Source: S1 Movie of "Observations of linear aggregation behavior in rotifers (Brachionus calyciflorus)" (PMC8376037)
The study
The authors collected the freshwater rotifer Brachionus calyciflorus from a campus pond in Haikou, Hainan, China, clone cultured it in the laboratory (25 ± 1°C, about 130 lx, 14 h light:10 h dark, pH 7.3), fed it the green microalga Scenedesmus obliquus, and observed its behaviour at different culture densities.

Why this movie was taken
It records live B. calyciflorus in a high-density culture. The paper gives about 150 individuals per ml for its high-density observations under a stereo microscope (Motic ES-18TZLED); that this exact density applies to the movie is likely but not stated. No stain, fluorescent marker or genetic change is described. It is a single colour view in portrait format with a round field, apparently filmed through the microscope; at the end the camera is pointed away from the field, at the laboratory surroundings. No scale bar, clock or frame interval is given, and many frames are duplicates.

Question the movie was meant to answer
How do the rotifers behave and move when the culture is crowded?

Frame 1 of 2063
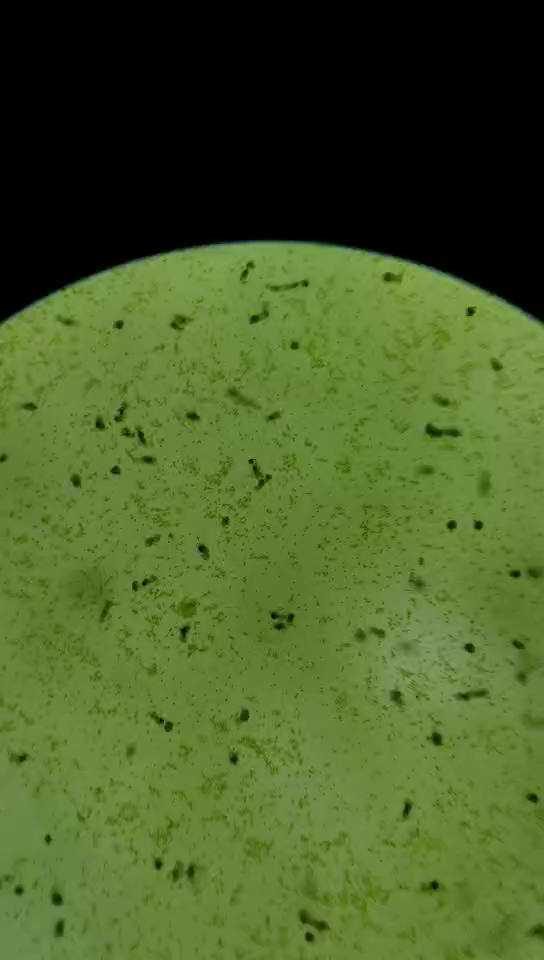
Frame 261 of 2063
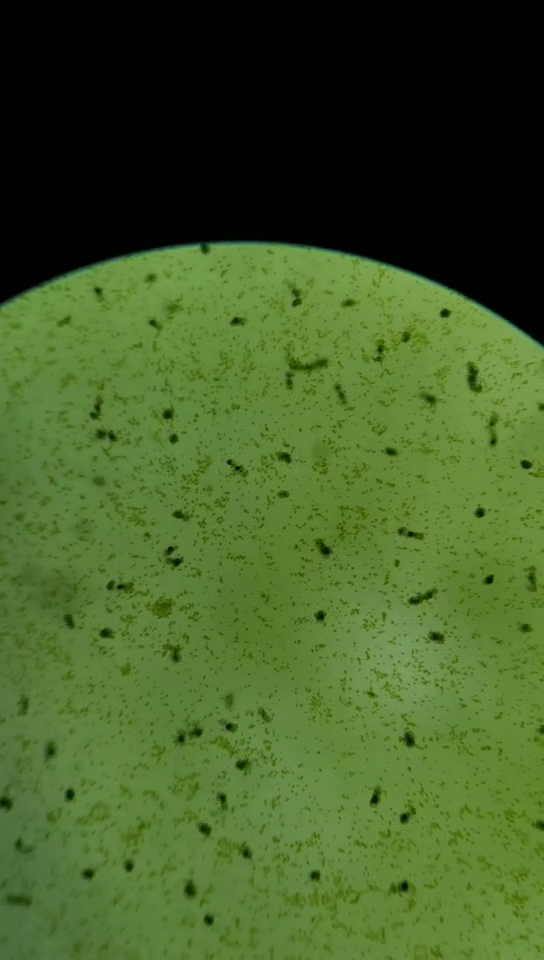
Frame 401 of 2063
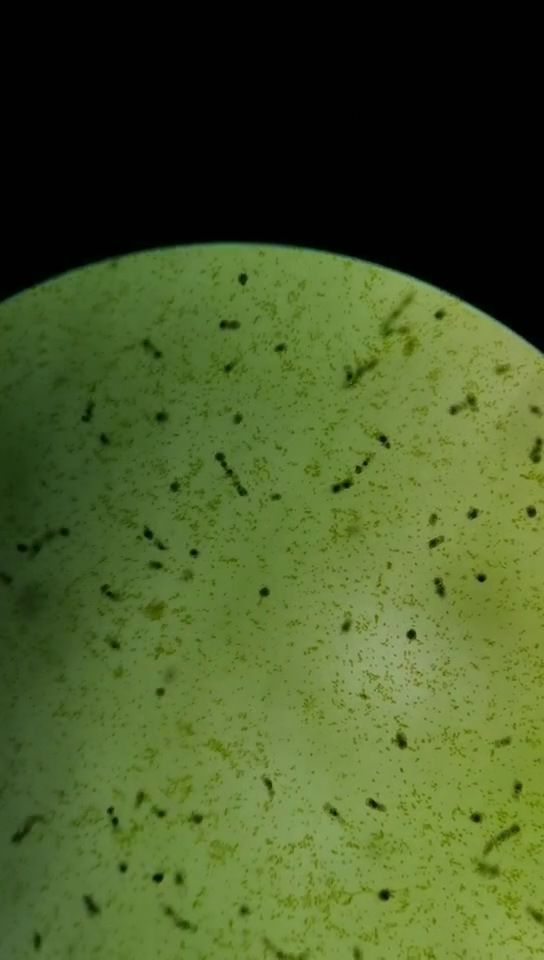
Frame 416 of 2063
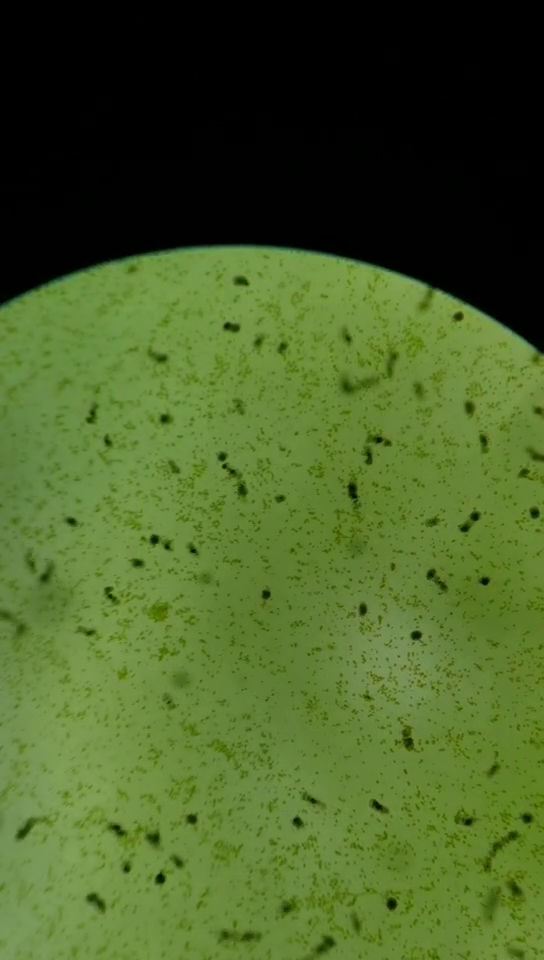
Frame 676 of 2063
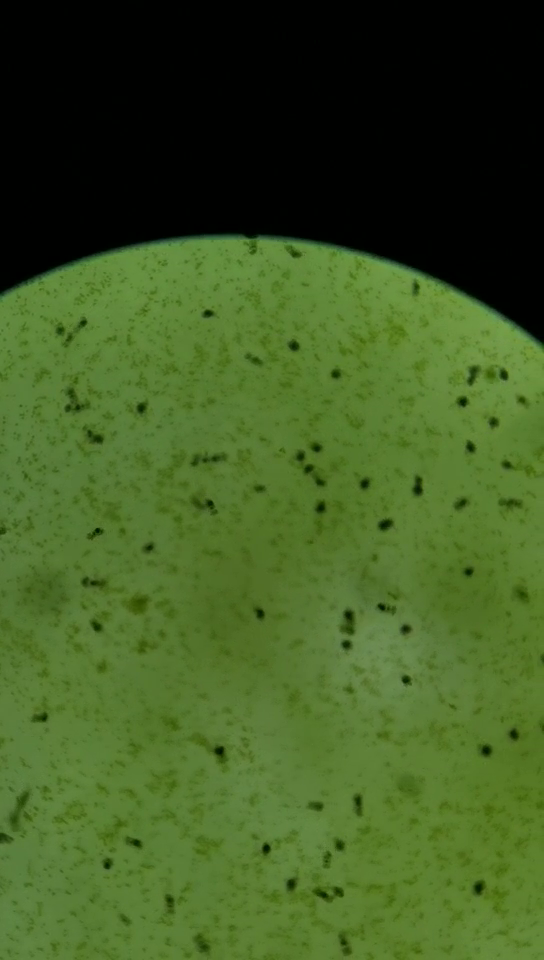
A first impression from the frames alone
Long-held fixed animals act as hubs where strings assemble, pivot and dissolve. Seen: a few sites keep their place against the algae almost throughout while visitors come and go. The upper-middle core gains a string by 401, loses it by about 500, is rebuilt into an X-shaped knot and stripped by 936, and carries a branched cluster again near 1766. Right of centre, groups gather and leave repeatedly. Inference: anchored animals may nucleate chains, through attraction or because a stationary body is easy to grip. Repeated rebuilding at one site is more striking than a single encounter.

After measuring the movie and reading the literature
Anchored rotifers gripped no more than swimmers
In one film of a crowded rotifer culture, eleven animals that stay in place are touched by neighbours about twice as often as chance overlap predicts, but so are swimming animals, so staying fixed does not by itself make an animal a centre for chains.

Three tests that the hub idea needs cannot be run: there are no inert decoys, no second movie and no clock. What follows rests on one film, with cause untested.

Crowded Brachionus calyciflorus form short strings, as the source paper reports. The first reader proposed that animals fixed in place act as hubs where strings assemble and dissolve. After aligning frames on the algae I found 11 sites holding a body for most of the film. The upper-middle core is one of them. A real string is built on it at frames 289-441, and visitors dock, form an X and leave at 725-881. The branched group near 1765 and the string near 1935, in contrast, arrive ready-made, so 2 of 4 core episodes are assembled there. The core's resting direction differs after the first visit, which suggests physical contact. Under the gatherings right of centre I found no long-held animal.

Do neighbours come to fixed animals? In rings around them, visitors were no commoner than at empty spots nearby. Do they stay in contact? Yes, more than chance. I followed each animal from a moment when it was alone and compared it with a copy of its outline pasted nearby. Fixed animals were in contact 6.2% of the time against 2.9% for the copies, with 8 of 11 sites above chance and 3 below (p = 0.042). Earlier versions agreed in direction, with p from 0.002 over all frames to 0.07 in sharp frames. So the reader's own refuting outcome, nothing beyond random crossing, did not occur.

But swimmers behave alike: 7.0% against 3.0%, and slow swimmers 6.3% against 2.6%. The swimmer value lies inside the range for fixed sites (4.2-9.0%), which is wide, so a modest difference could be missed. With one area rule, 22% of multi-body outlines include a fixed site, and the multi-body share is 14.9% for fixed and 12.8% for swimming outlines. This corrects an unequal comparison in my first version.

The best reading is that a rotifer that meets another tends to remain with it, and an anchored one keeps its address, so successive contacts are noticed together. Core and one left-hand animal are high in every touching test; this is a lead only, as sites were chosen after the fact.

The paper's figures and tables count strings and time pairs but do not separate anchored members. It carries an Expression of Concern I could not read.

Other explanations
1. Special hub by attraction or easy grip (first reader). The reader's own refuting result, contact no greater than random crossing, was NOT obtained: fixed sites exceed it at 8 of 11 (p=0.042). But arrivals show no excess and swimmers exceed chance as much, so nothing is special to being fixed. About 10%.
2. A few anchored animals (core, C) held unusually long. For: 13.2% and 11.4% touching vs 3.6% and 0.7% pasted. Against: F, also 11.6%, joins them only in this test, and H, I, J fall below chance; chosen after the fact. About 12%.
3. Only crossing in projection. Against: twofold excess in both groups and changed resting axis at core. For: pasted copies give about half of the contact time. About 3% as the whole account.
4. Drift, splice or repeated frames: rejected.

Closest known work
PMC8376037 (source, opened): nearest. Same strings in the same culture with density effect and durations. Not in it: comparison of fixed with swimming members, or a chance-overlap control. PMC2746195 (opened in passages): Brachionus males meet females, circle in contact and recognise a surface glycoprotein; same genus and contact-triggered behaviour, but mating, not chains. PMC12151374: not available. PMC3495898: listing only. No paper found that measures chaining at anchored rotifers, in an open-title-and-abstract search only. What is left as new is a small negative comparison in one film.

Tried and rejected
Missing tests that cannot be run: dead animals or beads as decoys, a low-density control, a second movie, real time (no frame interval).
Correction to my first submission: it compared fixed sites (about 8%) with swimmers (12.8%) under unequal area limits and said 87% of groups lack a fixed animal. With one limit the figure is 78%, and the matched test replaces that comparison; it no longer shows fixed animals below swimmers, only no clear difference. I also wrote that the excess sits at two sites; several sites share it. The twofold all-frame result was first discounted for blur; the matched sharp-frame test finds a similar ratio, so the excess over chance is kept.
Body-weighted swimmer shares (25-36%) set aside because long bodies inflate them. In a check, neighbours B and C see each other; masked in a check. Frames 1793-1857 (dark sweep) dropped. Windows in a check overlap and are not independent; animals whose outline was lost are left out. The touching measure detects the visible string at 293-441.

